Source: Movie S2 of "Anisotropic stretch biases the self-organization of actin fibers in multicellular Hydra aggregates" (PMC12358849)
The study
The authors dissociate the body columns of adult Hydra vulgaris into cells, let the cells reaggregate, and use imaging, image analysis and physical perturbations to study how the actin fibre pattern, which is lost on dissociation, is established again in the aggregate.

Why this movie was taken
It is part of the live description of unperturbed aggregates, at a finer time resolution than fixed samples allow. One free-floating aggregate in water, mounted in an FEP cuvette, is filmed with a light-sheet microscope (10x objective). The cells come from a LifeAct-GFP line that labels actin in the ectoderm, the outer cell layer (greyscale, brighter means more signal). Single panel; each frame is a maximum-intensity projection of a stack. The printed clock gives hours postaggregation (hpa), from 28:00 to 51:00 (the caption says 48); 139 frames, so about 10 min apart if evenly spaced. Scale bar 100 µm.

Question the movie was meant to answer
How does the arrangement of ectodermal actin fibres in an aggregate behave over this period, in time and across its surface?

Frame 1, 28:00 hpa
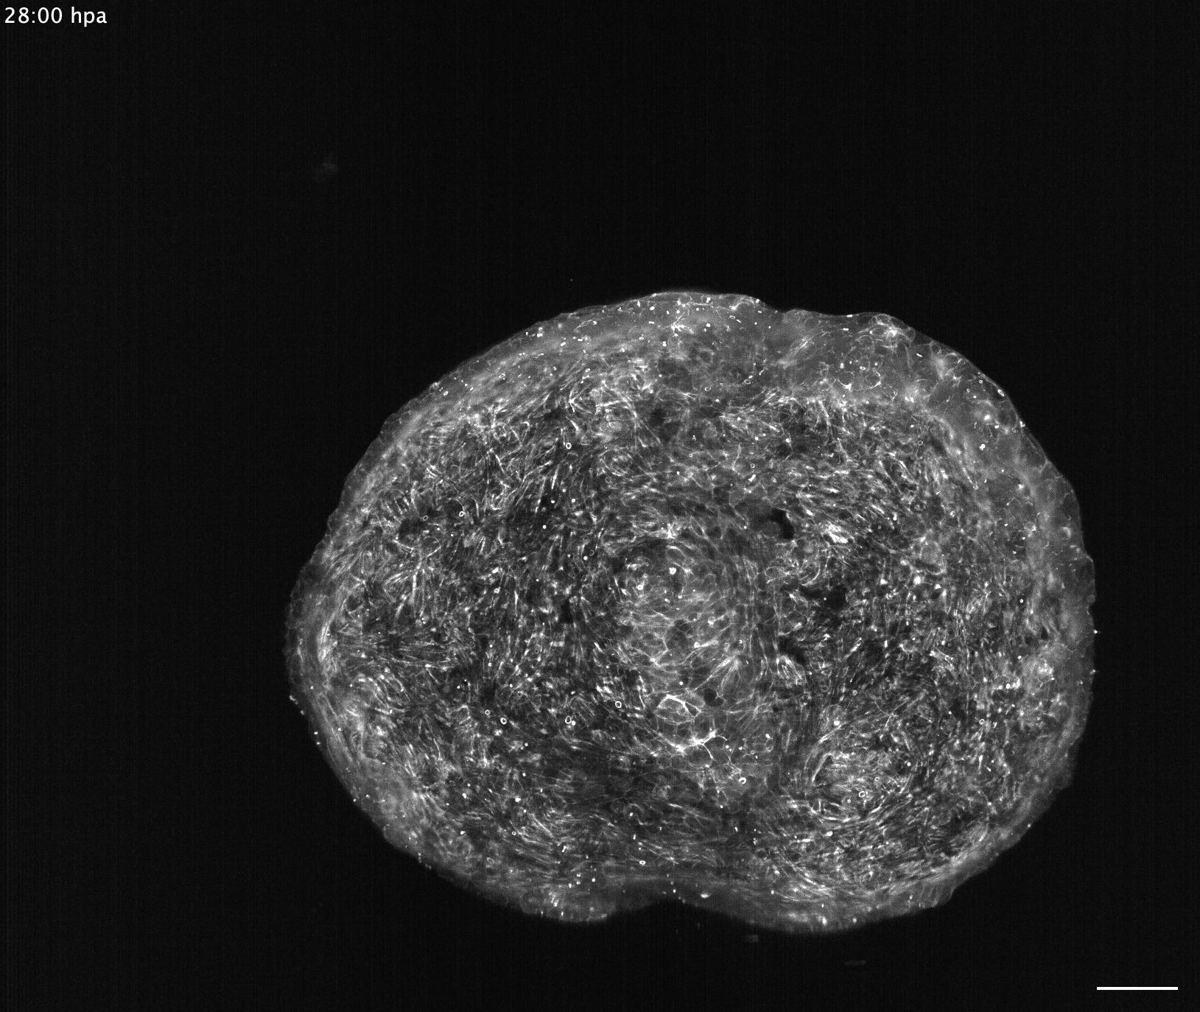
A Hydra aggregate is a body rebuilt from dissociated cells. In the intact polyp, ectodermal epitheliomuscular cells carry contractile actin bundles (myonemes) at their bases, against the extracellular matrix. These bundles join from cell to cell into long fibres running parallel to the mouth-foot axis, while endodermal fibres run around it. Dissociation erases this order and the body axis. In other aggregates, ectoderm and endoderm sort within the first day or so into a hollow two-layered ball, and new Wnt-expressing head organizers arise later. The experiment asks how the cells regain a shared fibre direction: from neighbours, from tissue stretch and shape, or from chemical signals.

At 28 hpa the ectodermal cells have already built fibres, but only local order. LifeAct marks short bundles, parallel within small patches and turned differently in the next, with a curved arrangement around a central patch. There, cell outlines dominate and fibres are sparse, so the cells have probably not yet assembled aligned myonemes, although apical cortex projected over the basal fibres could also contribute. The tissue, about 1 mm across, is still lobed, with an indentation on one side. Bright dots and small rings may be actin in nematocytes or at the apical surface; this frame cannot tell.

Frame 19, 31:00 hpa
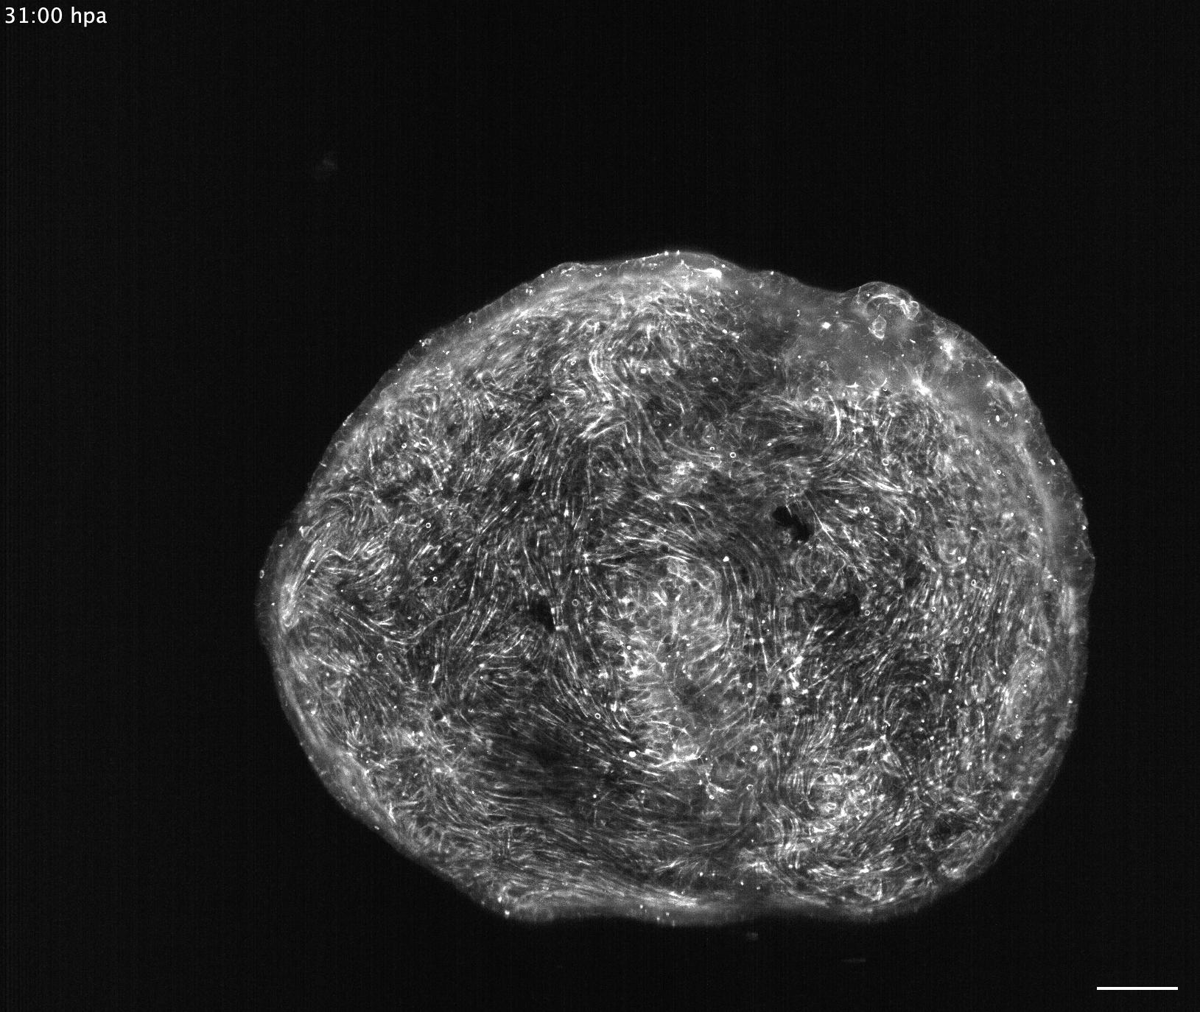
The ectodermal cells are joining their short actin bundles into fibres that run across many cells. Next to the central patch, LifeAct-marked dashes that pointed several ways at 28 hpa have gradually become long, nearly parallel streams. The cells probably turn or rebuild their myonemes to match their neighbours and couple them end to end at basal junctions. Large-scale flow seems a lesser contributor, since the dark gaps in the label stay in about the same places while fibres around them reorganize.

Order is still regional: streams bend, and some curl around the central patch as a whorl, so no single body axis is evident. Within the patch, the conspicuous cell outlines fade and short fibres appear, mainly from its rim inward, which supports late myoneme assembly there. A fibre-poor area near one edge persists.

The indentation has nearly flattened, and the projected area has grown steadily by about 9% (about 4% in diameter), probably because fluid fills the lumen or the tissue relaxes. Stretch could help align fibres, but this movie cannot separate it from neighbour coupling.

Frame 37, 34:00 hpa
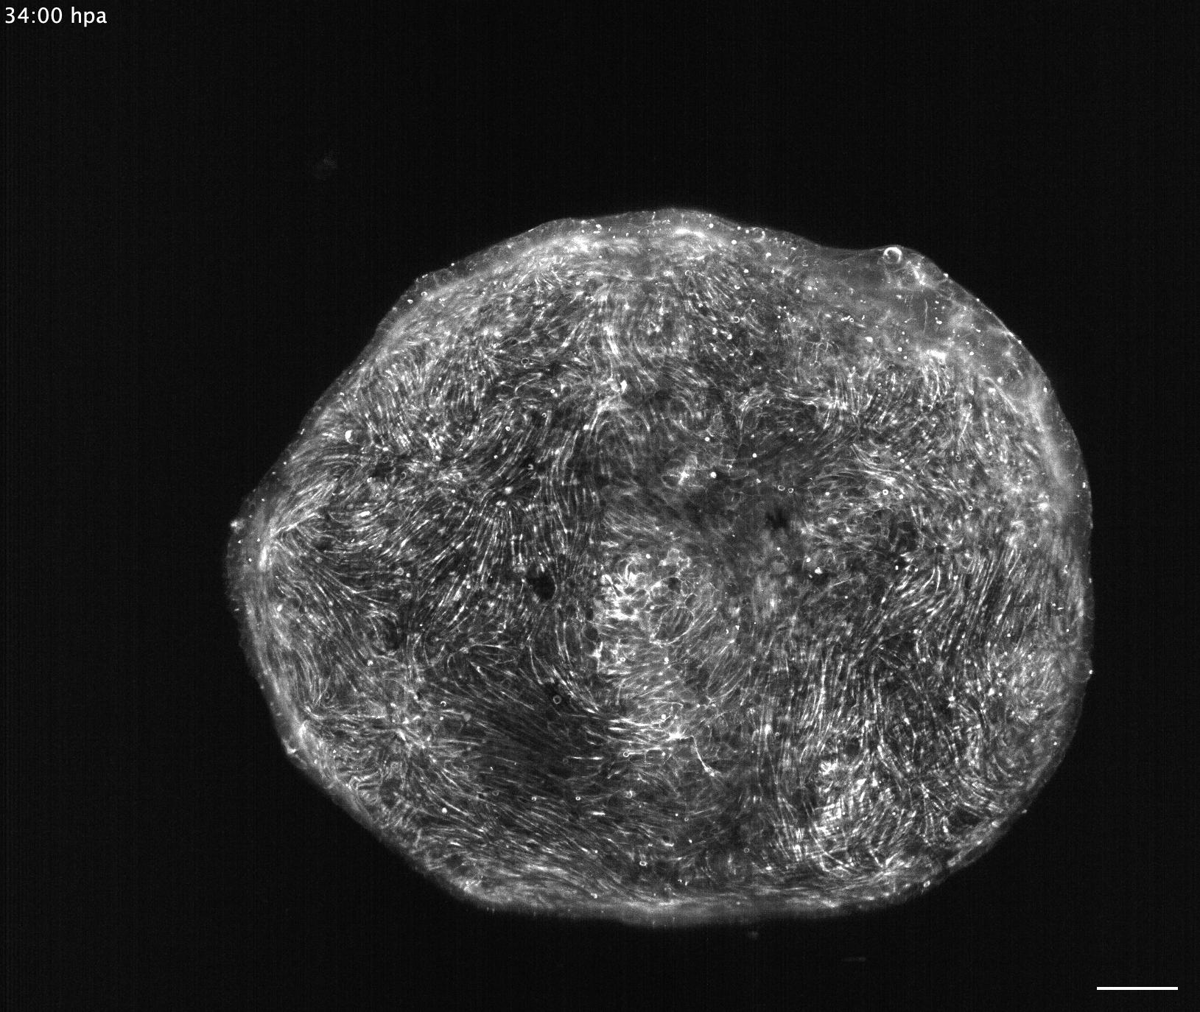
The ectodermal cells are merging their locally ordered patches into larger fields. On the flank beside the central patch, crossing LifeAct-marked fibres become broad, gently curving streams, mostly by 32:30 to 33:00. Neighbouring cells probably keep remodelling their myonemes toward a common direction. At the protruding tip of that flank, the fibres fan out from a focus, a place where directions cannot all match. In regenerating Hydra fragments such defects can mark future head or foot sites (PMC11925399), but nothing here assigns that fate.

The tissue also starts to pulse. At 31:30, 32:10 and 33:40 the region between the dark gap and the far flank blurs and its fibres fade, then they are sharp again within about 10 minutes. Brief myoneme contraction, which pulls the surface inward or moves it during the stack, would explain this better than actin turnover. At 34:00 a similar pulse dims the central patch's upper rim, narrows the gap and makes cell outlines conspicuous, so outlines at this moment say little about myoneme assembly.

The projected area grows by another 9% or so, at a broadly steady rate while the fibres align. Swelling and ordering therefore run together, and their timing cannot rule out a role for stretch.

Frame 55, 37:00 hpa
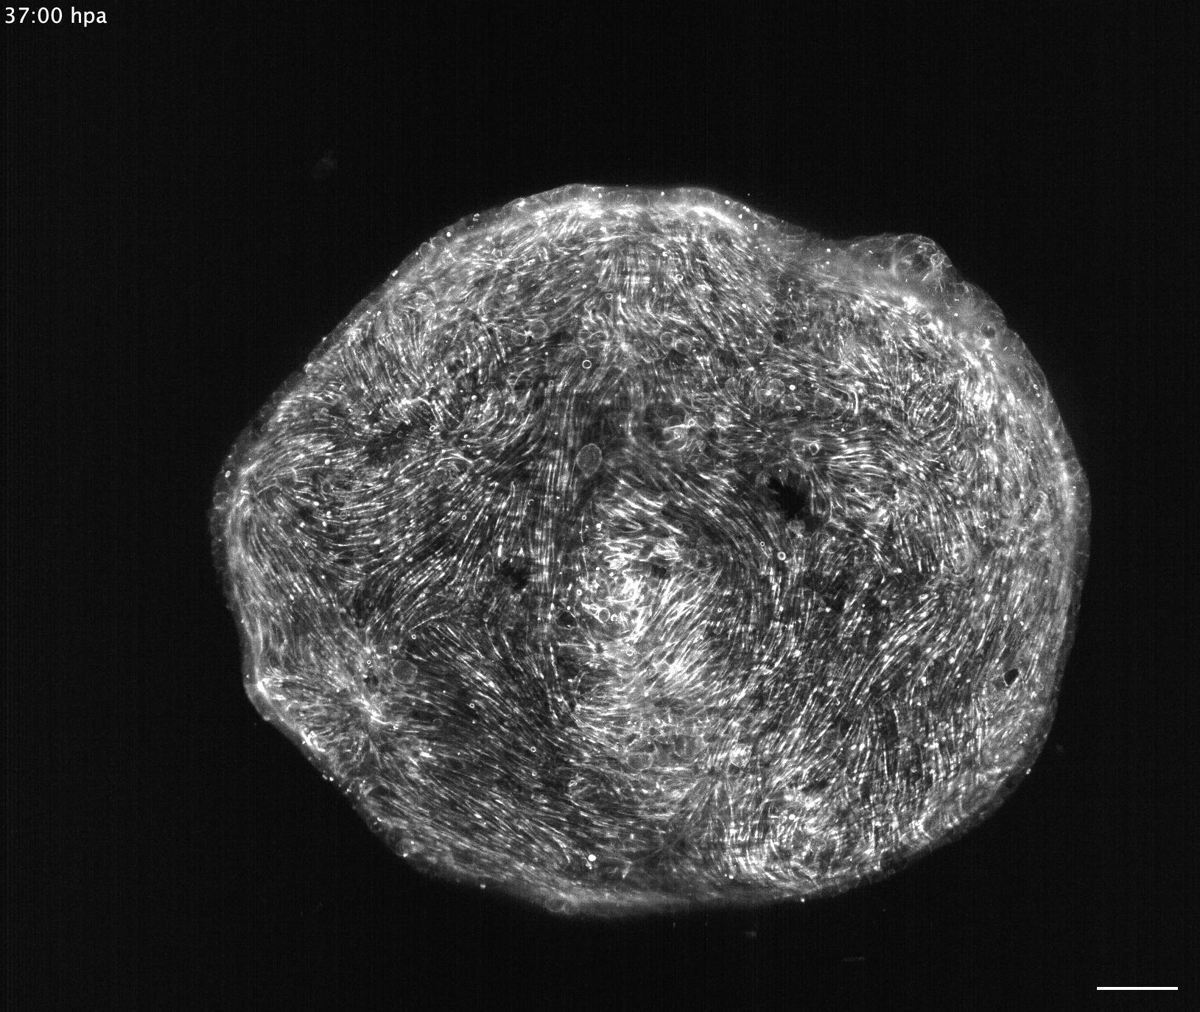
The ectodermal cells keep extending fibre order, and the central patch still trails its neighbours. The haze over the patch's upper rim at 34:00 clears by the next frame, revealing LifeAct-marked streams that were already there at 33:50. That haze was therefore a contraction, not a lack of fibres. By 37:00 those streams are longer and curve around toward the far flank as a continuous sheet. Inside the patch, short parallel fibres increasingly replace conspicuous cell outlines, although some outlines remain. These cells are probably assembling myonemes in register with ordered neighbours, although a weaker apical contribution could also unmask existing ones.

Beside the patch, fibres consolidate by about 35:00 into a long, straight band that then persists. It meets the patch fibres at a steep angle, so neighbouring domains still disagree. The fan at the protruding tip and a star-like focus farther along that flank also survive, suggesting that such mismatches resolve slowly.

The projected area grows only about 5%, roughly half the earlier rate, while alignment continues, so fast expansion is not needed for it; sustained tension could still guide it. Near the fibre-poor edge, rounded cells form a bulge, possibly cells being extruded.

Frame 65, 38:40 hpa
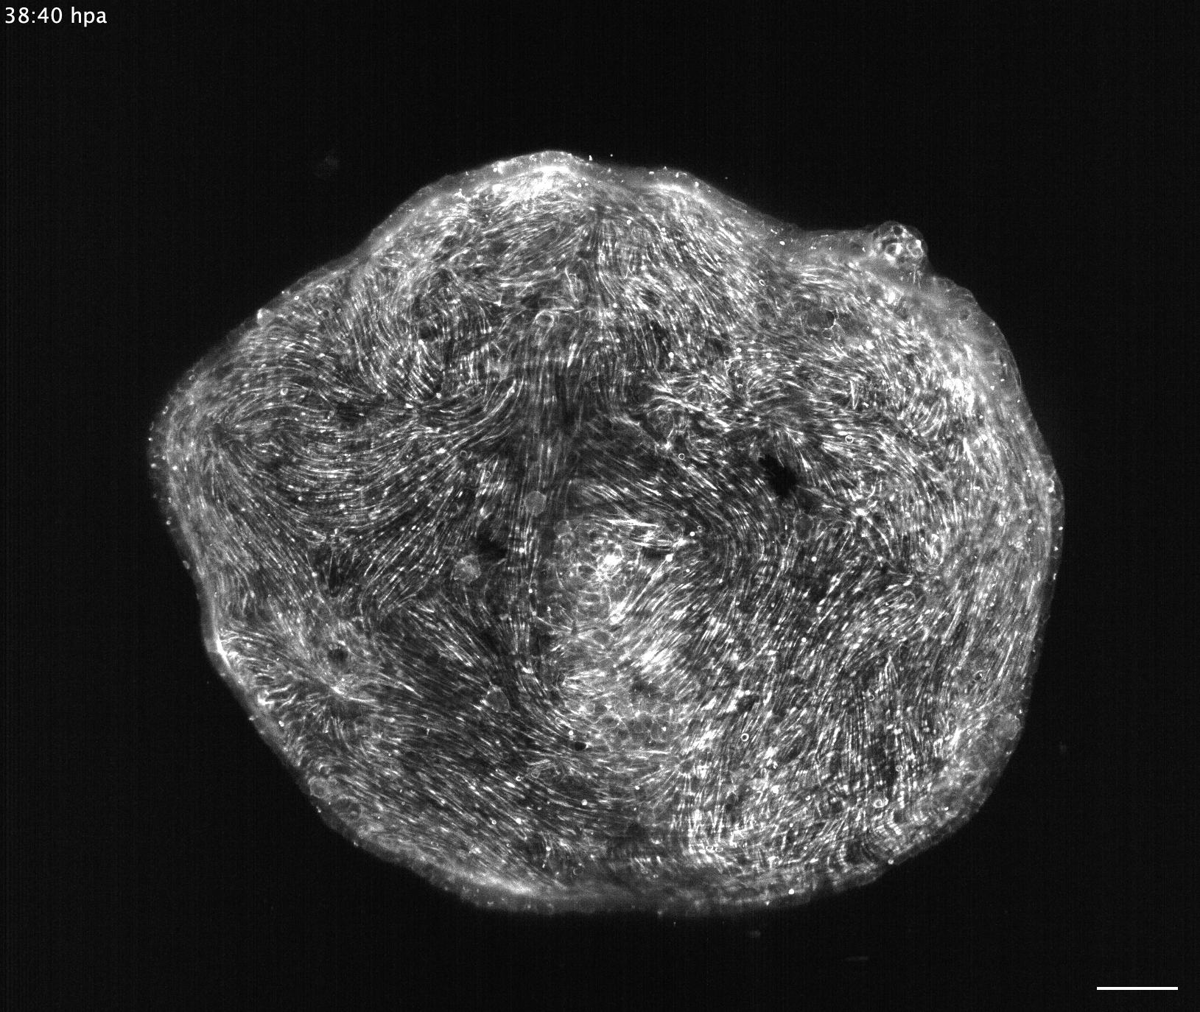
The ectodermal cells are linking neighbouring fields into one continuous pattern while the tissue pulses. On the flank beside the protruding tip, a disordered, crossing seam gradually gives way to long arcs that leave the tip focus and bend into the straight band, so myonemes there now meet at a shallow angle. Neighbour matching would produce this gradual bending, though tension between tip and band could also guide it. The fan at the tip survives. At the opposite end of the band, fibres converge toward the aggregate's edge from about 37:30.

At 37:20 and 38:20 the central patch turns compact and bright, the dark gap beside it narrows, and the outline widens. These brief changes probably reflect local contractions that push fluid and tissue outward. The tip stays extended at 38:40, with a shallow dent beside it, whereas the patch still shows many cell outlines and lags.

The rounded cells have gathered into a small attached knob, which strengthens the case for extrusion.

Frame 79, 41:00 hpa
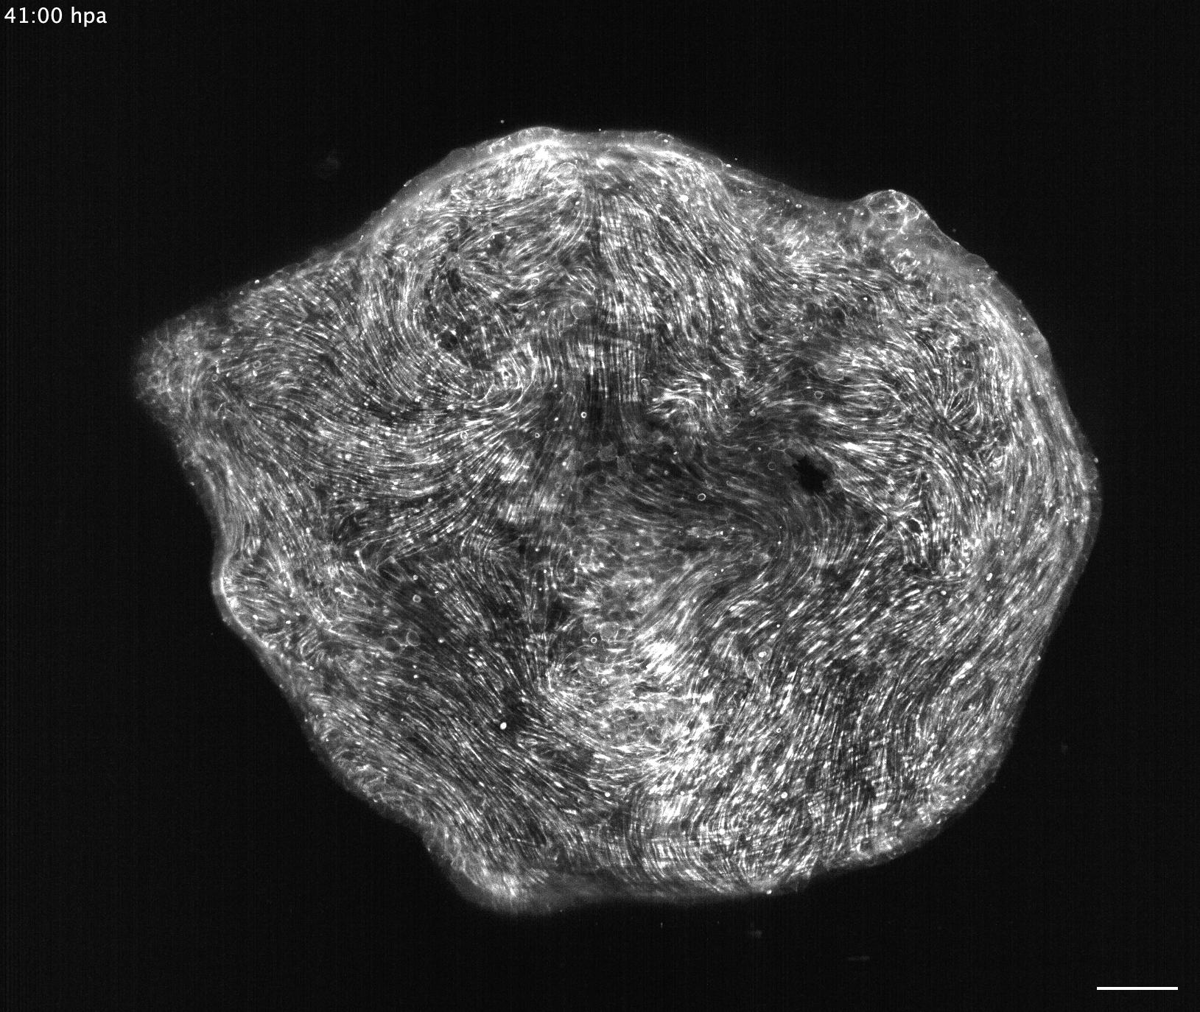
The ectodermal cells keep most of their shared fibre pattern while the tissue deforms more strongly than before, so order here is both built up and strained. The largest pulse so far comes at 40:20: the upper dome flattens by about 30 µm and notches, tissue beneath it sinks and dims, and the outline widens by about 35 µm. By 40:30 the dome and its fibres are back. Myonemes probably shortened together and drove lumen fluid sideways.

By 41:00 the lower part of the straight band is hard to follow, streams near the dark gap bend sharply and those above the band curl tightly, while the tip is pushed farther out and a bulge stands at the opposite lower edge. So quick a change suggests local contraction rather than wholesale myoneme rebuilding; later frames must show whether the band returns.

In the upper part of the central patch, fibres increasingly replace cell outlines, but its lower part still lags. Fibres along the far flank form clearer streams parallel to the edge. Between that flank and the dark gap, fibres converge on a star-like focus, distinct from the one near the tip. The gap persists after narrowing briefly at 40:10.

The knob has flattened into a broad-based bump since 39:30, so my extrusion reading is weakened; its cells may be reincorporating.

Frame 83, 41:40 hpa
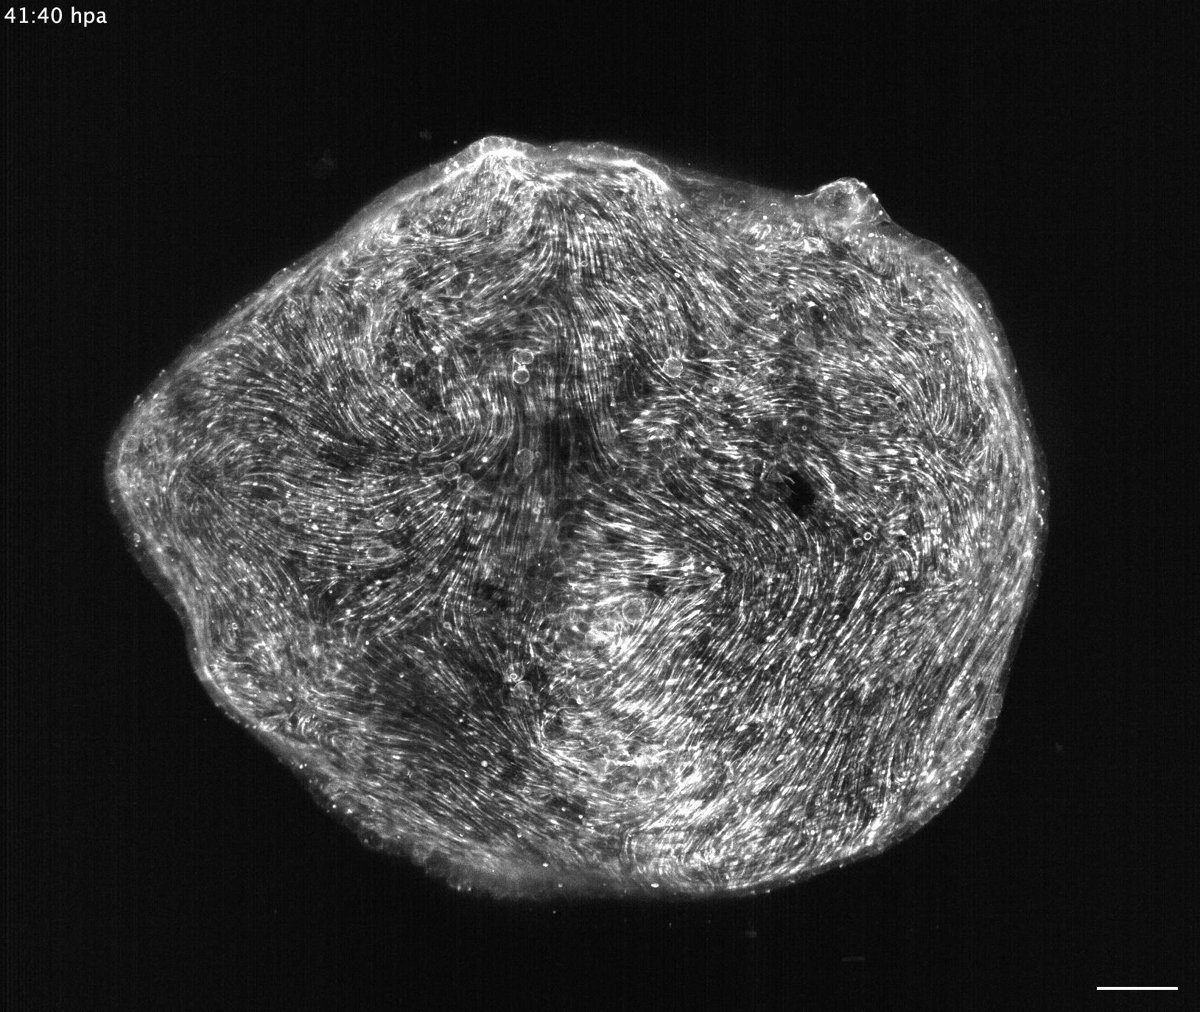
The ectodermal cells are contracting and relaxing without losing their fibre connections, so most of the change at 41:00 was reversible strain. By 41:10 the tissue has rounded and the dimmed area around the dark gap again shows sharp fibres. At 41:30 that area dims again, with the bulge at the lower edge prominent, and at 41:40 it clears and the bulge flattens. Each switch takes about one frame interval, too fast for wholesale myoneme rebuilding. Myonemes probably shorten together and pull the surface inward, where it images dimly, then fluid pressure and elastic matrix restore it.

The straight band can again be followed beside the central patch, which answers the question left at 41:00. The star-like focus and the dark gap also survive. In the upper patch, parallel fibres now meet the neighbouring stream in a sharp bend, so this mismatch remains; the lower patch still shows cell outlines. The tip has become blunter, while the bump is rounded again, leaving its fate open.

